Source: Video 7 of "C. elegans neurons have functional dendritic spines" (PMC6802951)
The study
The authors use light and electron microscopy, calcium imaging and genetics to examine small protrusions, called spines, on the dendrites of GABAergic DD motor neurons in the worm nerve cord.

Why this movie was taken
It combines calcium imaging with optogenetics. DD neurons express the calcium sensor GCaMP6s (brighter when calcium rises); A-class cholinergic motor neurons (VA and DA) express the red-light-activated channel ceChrimson. VA neurons are presynaptic to DD. Live L4 worms, glued to a slide, had been grown with all-trans retinal (ATR), the cofactor ceChrimson needs; worms without ATR are in a separate movie. Three examples are shown side by side, each with its own scale bar (2 µm). Arrows mark spines. Only GCaMP6s is shown, pseudo-coloured: dark blue is low, warm colours are high. Single-plane spinning-disk images, stated as 2 per second for 15 s; the printed clock runs from 0.0 to 14.2 s. A 561 nm pulse was given every 2.5 s, marked by a pink circle.

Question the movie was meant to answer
What does the GCaMP6s signal in DD spines and the dendritic shaft do during the recording, and does it bear any relation to the light pulses?

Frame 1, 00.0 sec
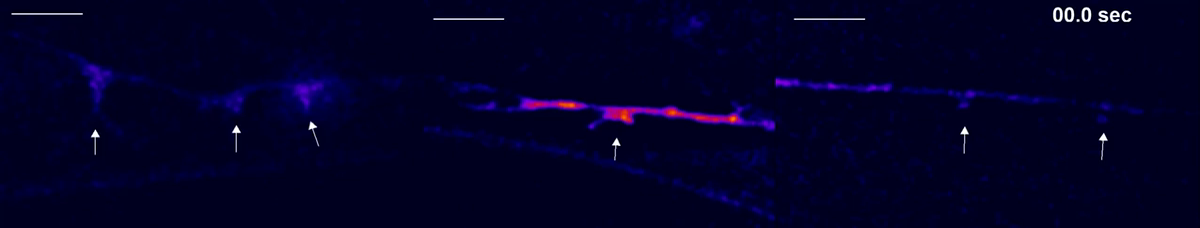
DD motor neurons are GABAergic cells that, in L4 worms, receive cholinergic input along a ventral dendrite and release GABA onto dorsal muscle, relaxing it while ventral muscle contracts. Small spines on that dendrite face presynaptic partners, including VA neurons. Normally, VA acetylcholine should open cation-permeable receptors on DD, and calcium should rise directly or through voltage-gated channels. A spine's narrow neck could confine that calcium, or it could spread along the shaft. Here 561 nm pulses will drive VA and DA through ceChrimson while GCaMP6s reports only DD calcium, so any light-linked rise must be relayed to DD, probably across VA synapses.

No pulse is marked yet, so this is a starting state, and it differs among examples. In the first, three spines and their bases carry modest GCaMP6s signal above a faint shaft. In the second, the shaft and the base of the marked spine are already bright, suggesting raised calcium before any marked pulse, or simply more sensor or thicker dendrite in focus. In the third, both spines are dim; one head appears separate from the shaft, its neck probably too thin or too dim to see. Because resting brightness mixes calcium with sensor amount, the changes within each spine will be informative.

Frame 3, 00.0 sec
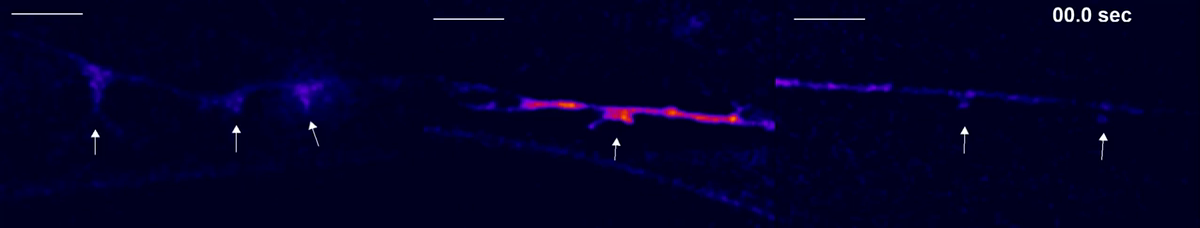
The DD dendrites show no calcium event here: GCaMP6s in every marked spine and its neighbouring shaft matches the starting state, and no pulse is marked. The clock still reads 0.0 s, so these frames probably repeat a single time point. They therefore cannot show that calcium was steady at rest, nor decide whether the bright second dendrite holds raised calcium or simply more sensor.

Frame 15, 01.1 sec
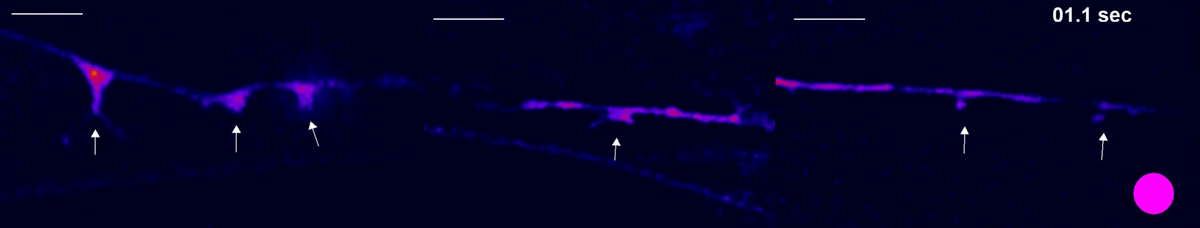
The DD dendrites now diverge as the first 561 nm pulse is marked. In the first example, calcium probably rises: GCaMP6s brightens in all three spines, most at the broad base of the first, and the adjoining shaft becomes clearer. In the third, the shaft and both spines brighten more modestly; the far head still looks detached from its shaft, so the two rise together without a visible neck.

VA acetylcholine could drive these rises, but one frame cannot establish that. GCaMP6s usually takes a few hundred milliseconds to brighten, so a signal already up in the pulse frame may have begun earlier, from ongoing network activity. Slight movement into focus could also add to it, particularly in the third example, where the spines shift.

The second dendrite dims along both shaft and spine, which favours a starting signal that included raised calcium now decaying, although a focus change remains possible. Here the first pulse has brought no immediate rise.

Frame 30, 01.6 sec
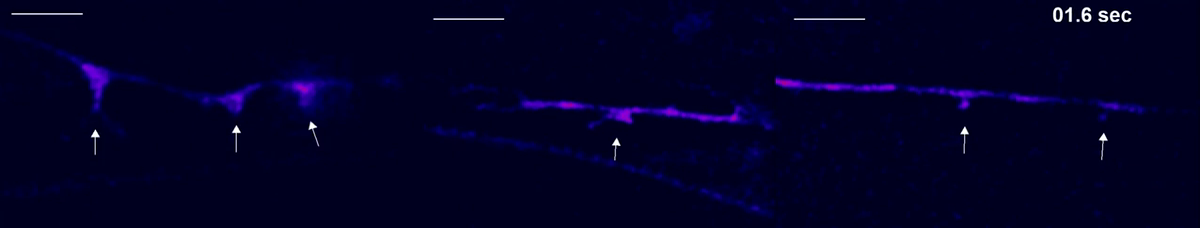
The DD dendrites show no delayed calcium build-up after the first pulse; instead, GCaMP6s falls in much of what is visible within about half a second. In the first example all three spines dim, the first spine to about half its pulse value and the others to about two-thirds or more, and the shaft fades with them. Calcium is probably being pumped out or buffered there after a brief rise. In worm GABA neurons driven by longer light stimuli, GCaMP6s signals decayed with a time constant of about 1.1 s (PMC6057746), which would leave about 60% after this delay, so the sensor can follow a fall of this speed. A small spot and fine processes near the first spine also fade, so a focus shift or the end of stray pulse light may contribute.

The second dendrite keeps dimming along both shaft and spine, consistent with continuing decay of calcium raised before the pulse.

In the third, the nearer spine holds its signal while parts of the shaft dim, whereas the far head fades beside a shaft that stays visible. Spine and shaft calcium may therefore be partly separate, but these structures have shifted slightly, so this remains tentative. One pulse cannot establish a link to VA activation; repetition at later pulses would be stronger evidence.

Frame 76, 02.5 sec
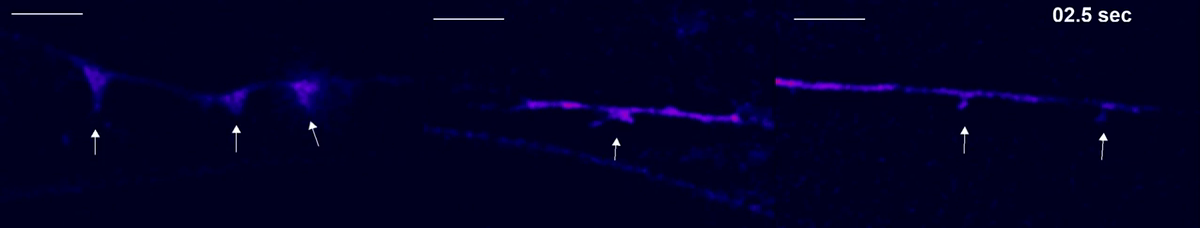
The DD dendrites are mostly settling between pulses: no new pulse is marked, and no spine ends the interval with a sustained rise. In the first example, GCaMP6s in the first spine declines by about a third over 0.8 s, with its stalk fading before the broad base. This continues the fall after the pulse at a slower rate, as expected if most of the brief calcium rise has gone and the remainder is cleared more gradually. The base may keep its signal longer because it is thicker, or because it exchanges calcium with the shaft. The other two spines fluctuate and end dimmer, the second by about a third.

The second dendrite has largely stopped dimming, so much of its remaining brightness probably reflects resting calcium and sensor amount.

In the third, the far head brightens briefly beside a weak shaft, then fades; the nearer head also dims by the end. Local spine calcium could do this, but so could focus: the far spine now looks faintly joined to the shaft, supporting a thin neck that drifts in and out of the plane.

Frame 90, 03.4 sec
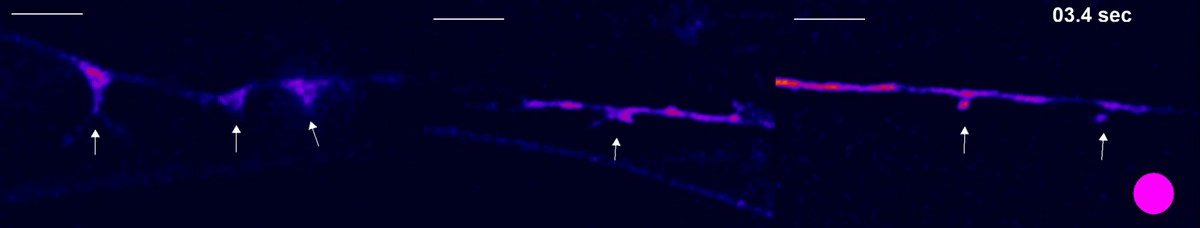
The DD dendrites brighten together at the second marked pulse, so the rise in the first and third examples has now repeated, strengthening a link to VA activation. In the first, GCaMP6s about doubles at the first spine's base and extends down its stalk, while the second and third spines each rise by only about a quarter. In the third, the nearer and far heads both more than double, and the shaft beside and away from them about doubles; the far neck is again unseen. Calcium there is not confined to spines: VA input probably depolarises the dendrite and opens voltage-gated channels, or calcium spreads between compartments.

The second dendrite brightens by roughly a quarter at its spine and along the shaft. The body surface beside it, which carries no calcium sensor, brightens about as much, and spines in the companion movie of worms without ATR gain up to about half at this pulse. The second dendrite and the weaker two spines of the first therefore need not have responded to VA; stray pulse light or sensor recovery during the preceding imaging gap could do the same. The doublings in the first spine and the third dendrite are larger than that.

The 0.9 s gap hides the onset, so activity before the pulse remains possible.

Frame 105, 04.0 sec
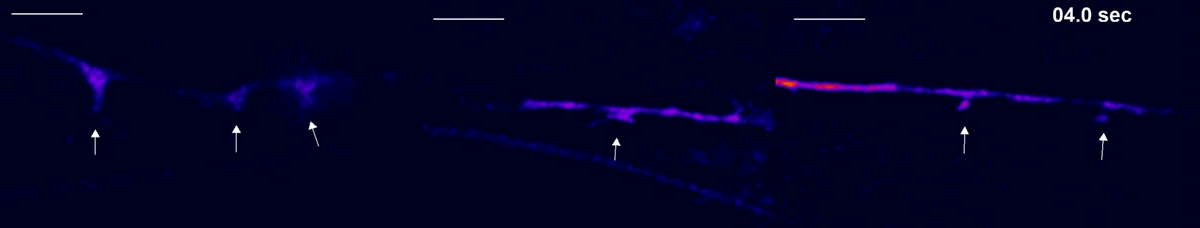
The DD dendrites again lose GCaMP6s signal within about half a second of a marked pulse, and this time all three examples fall together. In the first, all three spines lose between a third and a half, and the shaft between them nearly disappears. The second dendrite's slight rise also reverses along spine and shaft. In the third, both heads dim by about a third and the nearby shaft becomes patchy, while its brightest stretch, farther along, keeps about 90% of its rise and stays well above its level before the pulse.

Calcium extrusion and buffering after a brief synaptic rise could produce this at a rate worm GABA neurons can reach (time constant about 1.1 s in PMC6057746). However, the faint body surface in the first two examples fades in the same step, and spines of no-ATR worms in the companion movie also brighten at this pulse and then dim, by up to about 40%. Part of the sudden drop is therefore not VA-driven, and a lasting signal is better evidence than the drop. The third dendrite's brightest stretch provides it, and probably reports calcium that entered the shaft and is cleared slowly there.

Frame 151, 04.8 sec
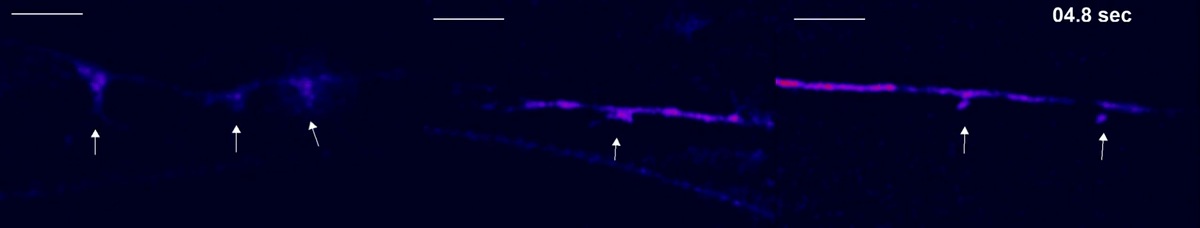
The DD dendrites continue to recover from the second-pulse rise, with no new pulse marked and no shared calcium event. In the first example, GCaMP6s in the first spine declines by about a third over 0.8 s, with base and stalk now falling together; the stalk's earlier fading after the first pulse does not clearly repeat, so there is little sign here that the broad base clears calcium more slowly. The other two spines only fluctuate, and the second dendrite is nearly steady, probably close to rest.

In the third, the brightest shaft stretch, which largely held during the initial drop, now dims stepwise by about a fifth. This gradual decline fits calcium extrusion over seconds, and it leaves the stretch brighter than before the second pulse. The nearer head is nearly steady, while the far head brightens by about a third beside a steady shaft. The far spine may handle calcium semi-independently, but its small size makes it sensitive to focus, so this is tentative.

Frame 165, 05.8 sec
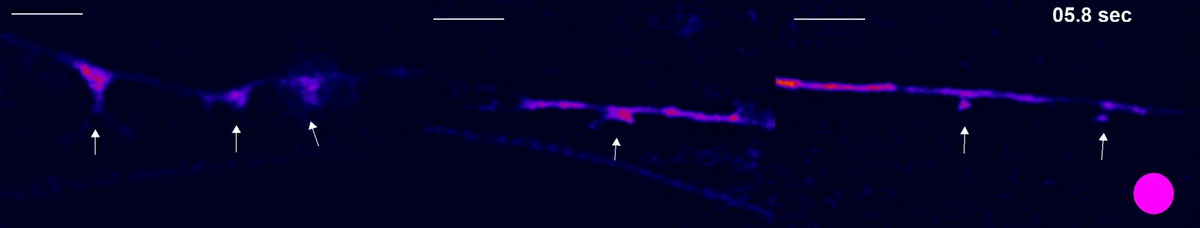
The DD dendrites brighten for a third time with a marked pulse. In the first two examples the gain is largest where spine meets dendrite, as expected if VA acetylcholine lets calcium in at or near these contacts. In the first example, GCaMP6s more than doubles at the first spine's base. The second spine, which gained only about a quarter at the last pulse, also more than doubles, while the third rises by nearly half. The second dendrite gives its clearest response yet: its marked spine rises by about 60%, the shaft by 35–40%, and the body surface beside it by only about 20%.

In the third, calcium rises mainly in the shaft, by about a third in its brightest stretch and beside the far spine. The nearer head gains somewhat less and the far head does not change. Such uneven gains argue against stray pulse light as the sole cause, although focus could mask a small head's response.

Spines thus vary from pulse to pulse, perhaps through variable transmitter release. The roughly one-second gap again hides onset, so the light link remains correlative.

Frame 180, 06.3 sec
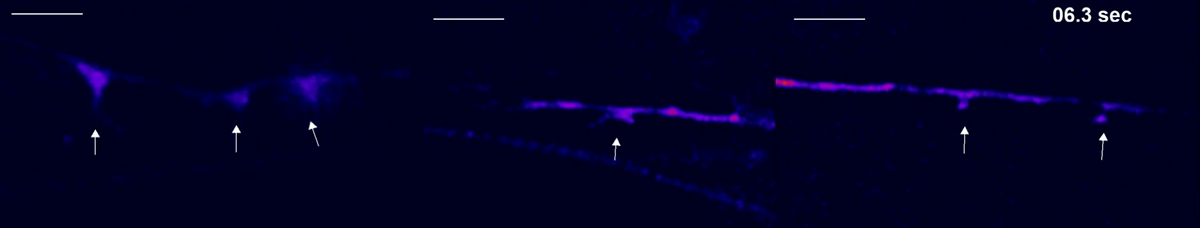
The DD dendrites lose GCaMP6s signal within half a second of a marked pulse for the third time, but compartments now differ clearly. In the second example, the marked spine falls by about two-fifths while the bright shaft spots beyond it lose under a fifth. This reverses the spine-centred gain of the third pulse, as expected if calcium entered near a synaptic contact and was then buffered, extruded or diluted into the dendrite. The body surface beside that dendrite dims by only about an eighth, so light loss or focus alone explains the spine's drop poorly.

In the third, the shaft dims, including its brightest stretch, and the nearer head fades. The far head holds or brightens slightly, with a faint link to the weakening shaft. This repeats its behaviour in the interval after the second pulse and strengthens the case for semi-independent spine calcium, though its position also shifts slightly.

In the first, the first spine's base and the second spine dim sharply, and the third less. Both the first and second still hold about 1.6 times their signal before the pulse, which favours real residual calcium. The body surface there fades too, so focus or stray pulse light may still contribute.

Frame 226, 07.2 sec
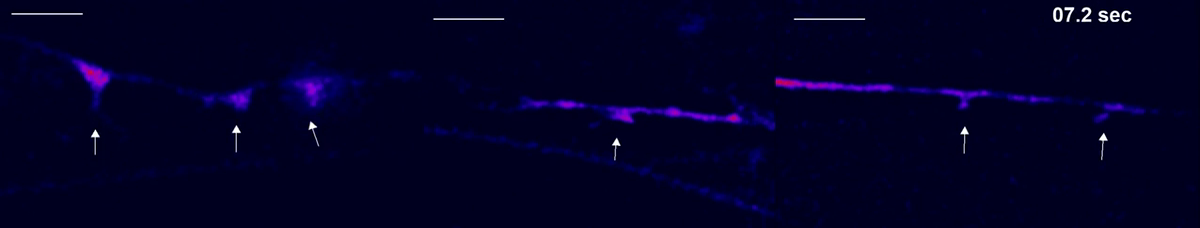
The first DD dendrite gains calcium signal with no pulse marked, unlike the decline in earlier gaps. GCaMP6s climbs stepwise in all three spines over about 0.9 s, by roughly half in the first and third and by about 80% in the second. Ongoing cholinergic activity, or calcium entry outlasting the third pulse, could produce this; DD dendrites also make spontaneous calcium waves lasting several seconds in unstimulated worms (companion movie). However, the faint body surface below that dendrite also becomes clearer, while the surface in the second example does not, so a focus change in the first worm may contribute. Either way, not every rise here is pulse-locked, so a signal already up at the next pulse could not be credited wholly to VA activation.

The second dendrite stays nearly steady: its spine regains a little signal early, and the neighbouring shaft spots hold or fade slightly. In the third, the brightest shaft stretch persists while the shaft between spines becomes patchier. The far head, which held its signal after the pulse, now dims and looks elongated, so its apparent independence may partly reflect focus.

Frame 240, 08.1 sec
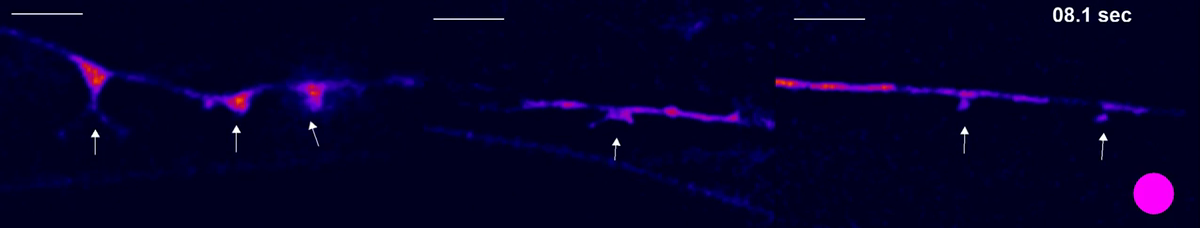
The DD dendrites show another pulse-linked calcium rise in all three examples, with the fourth pulse marked. In the first, GCaMP6s triples in the second spine, doubles in the third and rises by about 70% in the first, and the shaft joining them becomes clearer. Dendrite beyond the third spine, almost invisible until now, also lights up. Repeated VA drive could be summing with calcium already rising before this pulse, so not all of the gain can be credited to it. Spines of no-ATR worms in the companion movie gain up to about twofold at this pulse, so the second spine's tripling stands out most clearly. Fine branches at the first spine's tip reappear and the body surface is clearer too, so focus or stray light contributes.

In the third, the brightest shaft stretch, the nearer spine's base, and the far head with its adjacent shaft all rise. This joint response weakens the case for independent far-spine calcium.

The second dendrite responds unevenly: the shaft spot just beyond the marked spine brightens by almost half while the spine gains little, so its spine-centred response to the third pulse does not repeat.

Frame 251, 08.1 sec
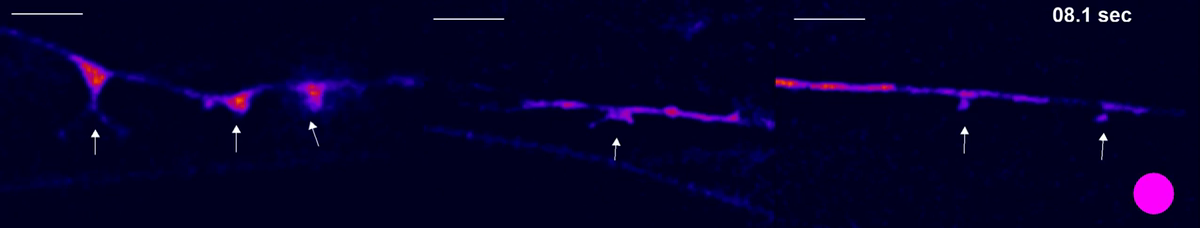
The DD dendrites show no new calcium change: GCaMP6s keeps the same pattern in every marked spine and shaft, with the clock still at 8.1 s and the fourth pulse still marked. These frames probably repeat a single exposure, so they do not show a calcium plateau or sustained VA drive, and they say nothing about how fast the rise decays.

The held moment does show how differently signal is distributed near this response. In the first dendrite, the three spines are far brighter than the thin shaft between them, whereas in the third the brightest signal lies in a shaft stretch away from both marked spines. Spine-restricted calcium could explain the first pattern, but broad spine bases also hold more sensor than a thin shaft, so brightness alone cannot separate calcium concentration from volume.

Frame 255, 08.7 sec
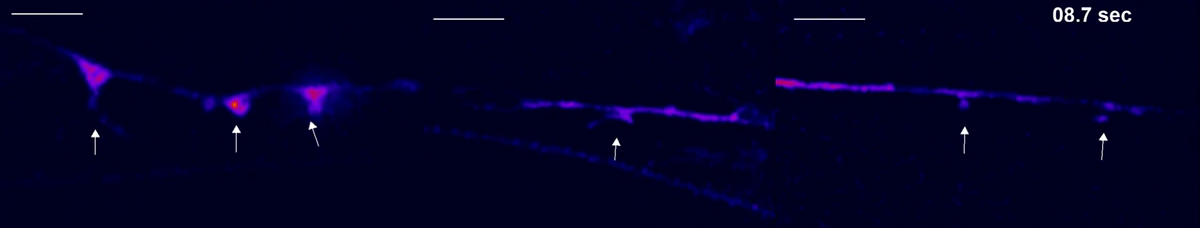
The DD dendrites lose GCaMP6s signal within about half a second of a marked pulse for the fourth time, but the first dendrite now keeps more of its rise. Its first spine falls most, by almost two-fifths, and its stalk fades, while the second spine loses about a quarter and keeps a bright core and the third loses about a fifth. The second spine still holds more than twice its signal before the pulse, and the newly visible dendrite beyond the third spine stays lit. Residual calcium probably remains there, because this rise was larger and may have built on calcium already climbing before the pulse.

In the third, the brightest shaft stretch and the nearer spine dim, and the far head now falls together with its adjacent shaft, which thins to two spots. It held its signal after the third pulse, so the case for semi-independent spine calcium weakens further.

In the second, the shaft spot that had brightened fades by over a third and the marked spine by about 30%. The body surface nearby dims by only about a tenth, so loss of stray pulse light or focus does not easily explain the whole drop.

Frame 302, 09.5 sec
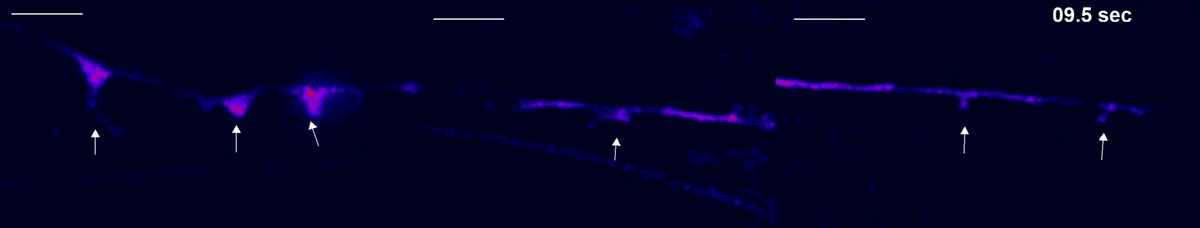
The DD dendrites show mixed behaviour between pulses, with slow calcium clearance in some compartments and no rise shared by all three examples. In the first, the second spine loses its bright core within about 0.2 s, holds, then dims again by 9.5 s, as expected if residual calcium is being buffered and extruded. The third spine instead gains a bright spot at its base around 9.2 s and partly keeps it, and the dendrite beyond it brightens stepwise. Neighbouring stretches of one dendrite can therefore change in opposite directions, perhaps through separate ongoing inputs, although the third spine's outline also changes, so focus could contribute.

In the second, the marked spine fades by about a fifth while a distant shaft spot brightens modestly, a small change not tied to a marked pulse.

In the third, the brightest shaft stretch fades slightly. The far head becomes joined to its shaft by a faint neck, strengthening the view that its earlier detachment reflected a thin neck leaving focus. Such a connection could let calcium exchange between spine and shaft, but does not show that it does.

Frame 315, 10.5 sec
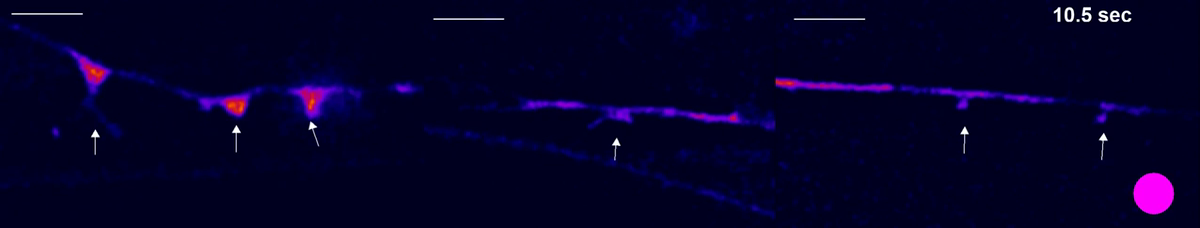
The DD dendrites respond again with the fifth marked pulse, and in the first example calcium rises strongly in all three spines. GCaMP6s doubles in the second spine and rises by about 70% in the first and by half in the third, with a smaller absolute gain along the shaft between them; the dendrite beyond the third spine also doubles. The second and third spines changed in opposite directions just before, so their joint rise suggests that a shared VA drive can override separate ongoing inputs.

In the third, calcium rises by about half in the brightest shaft stretch and by nearly as much at the nearer head. The far head brightens by about two-thirds, more than its adjacent shaft, to which a faint neck joins it.

The second dendrite gains about 40% at its marked spine and less along most of the shaft. The body surface beside it brightens by nearly a third, and no-ATR spines in the companion movie also gain at this pulse, so this dendrite again gives little that is specific to VA input. Pulse-linked rises have now occurred five times in the first example, but onset again falls in an unsampled second.

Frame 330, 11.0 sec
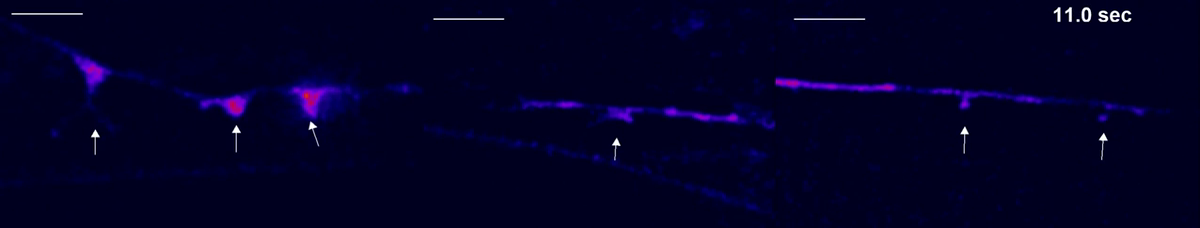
The DD dendrites lose GCaMP6s signal within about half a second of a marked pulse for the fifth time, but unevenly. In the first example, the first spine falls most, by about 45%, and the second nearly as much, by about 40%, though its core stays bright; the third loses only about a quarter. The third also lost least after the fourth pulse, so it may clear calcium more slowly or receive longer-lasting input. It sits in a diffuse out-of-focus glow, however, which would blunt any fall measured there. The second and third spines remain about 20% above their signal before the pulse, whereas the first has returned to it.

In the third, the brightest shaft stretch dims by about a quarter and the nearer head largely holds its signal. The far head dims with its adjacent shaft and again looks detached, so its thin neck has probably slipped out of focus or become too dim to see.

The second dendrite loses its small gain along the shaft, with less change at its spine.

Extrusion and buffering fit these falls, but the body surface beside the second dendrite dims by about a quarter and the fine branches near the first spine fade too. Stray pulse light or focus may therefore account for part of the sudden drop.

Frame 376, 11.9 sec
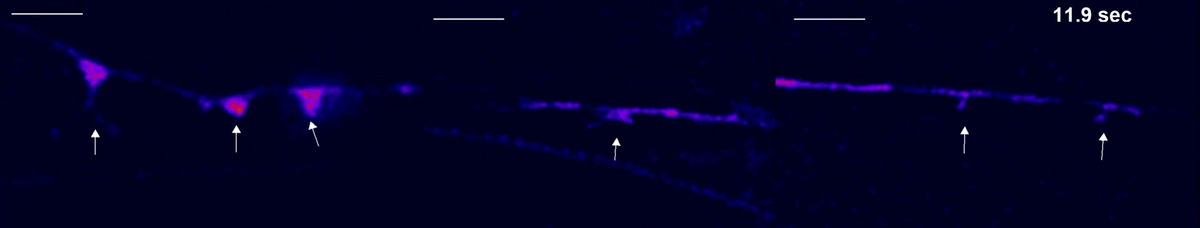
The DD dendrites settle between pulses and then gain small GCaMP6s signals by 11.9 s, with no pulse marked. In the first example, the first and second spines dip together by 11.6 s and brighten again by 11.9 s, while the third spine's base follows a similar course, its tip fades slightly, and the dendrite beyond it climbs by about half. Renewed calcium entry from ongoing input shared along the dendrite would fit this dip and recovery better than slow clearance alone, although a small focus shift could move them together too.

In the second, the farther shaft spots fade stepwise, as expected from clearance, while the spot nearest the marked spine brightens at the end. Opposite changes along one short shaft suggest local calcium handling, although a slight tilt of the dendrite through the focal plane could look similar.

In the third, the brightest stretch dims slightly and then levels off. The shaft beside the far spine brightens last, but that head also shifts, so focus may contribute. These late gains are smaller and patchier than most pulse-linked rises in the first example.

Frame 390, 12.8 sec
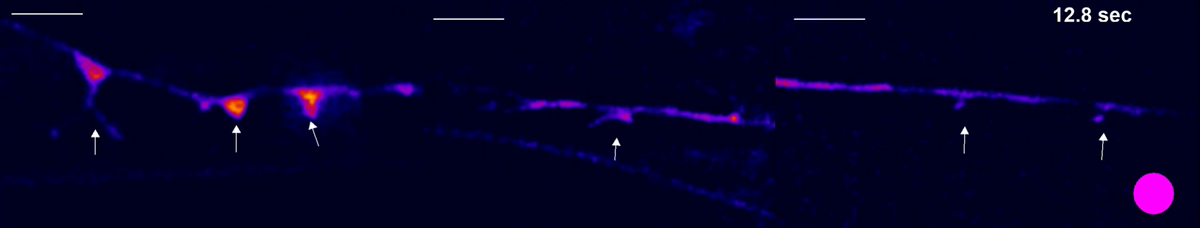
The DD dendrites respond to the sixth marked pulse, and the first example again gives the clearest calcium rise, now on all six pulses. GCaMP6s rises by about three-quarters in the second and third spines and by about 40% in the first spine's base, while the dendrite beyond the third spine doubles. The second spine was already recovering at 11.9 s, so VA drive probably added to ongoing input there. The first spine's stalk and fine branches reappear too, so focus or stray pulse light may contribute.

The second dendrite responds on both sides of its marked spine but little at it: a distant shaft spot almost doubles and so does the stretch on the opposite side, while the shaft spot nearer the spine dims slightly. The body surface beside them gains only about a quarter. Such opposite changes do not fit uniform stray light, and suggest local calcium entry or a tilt through focus.

In the third, the far head brightens and its adjacent shaft becomes more continuous, and the brightest stretch gains about a quarter, less than at the fifth pulse. Calcium responses thus recur with pulses, but their location varies.

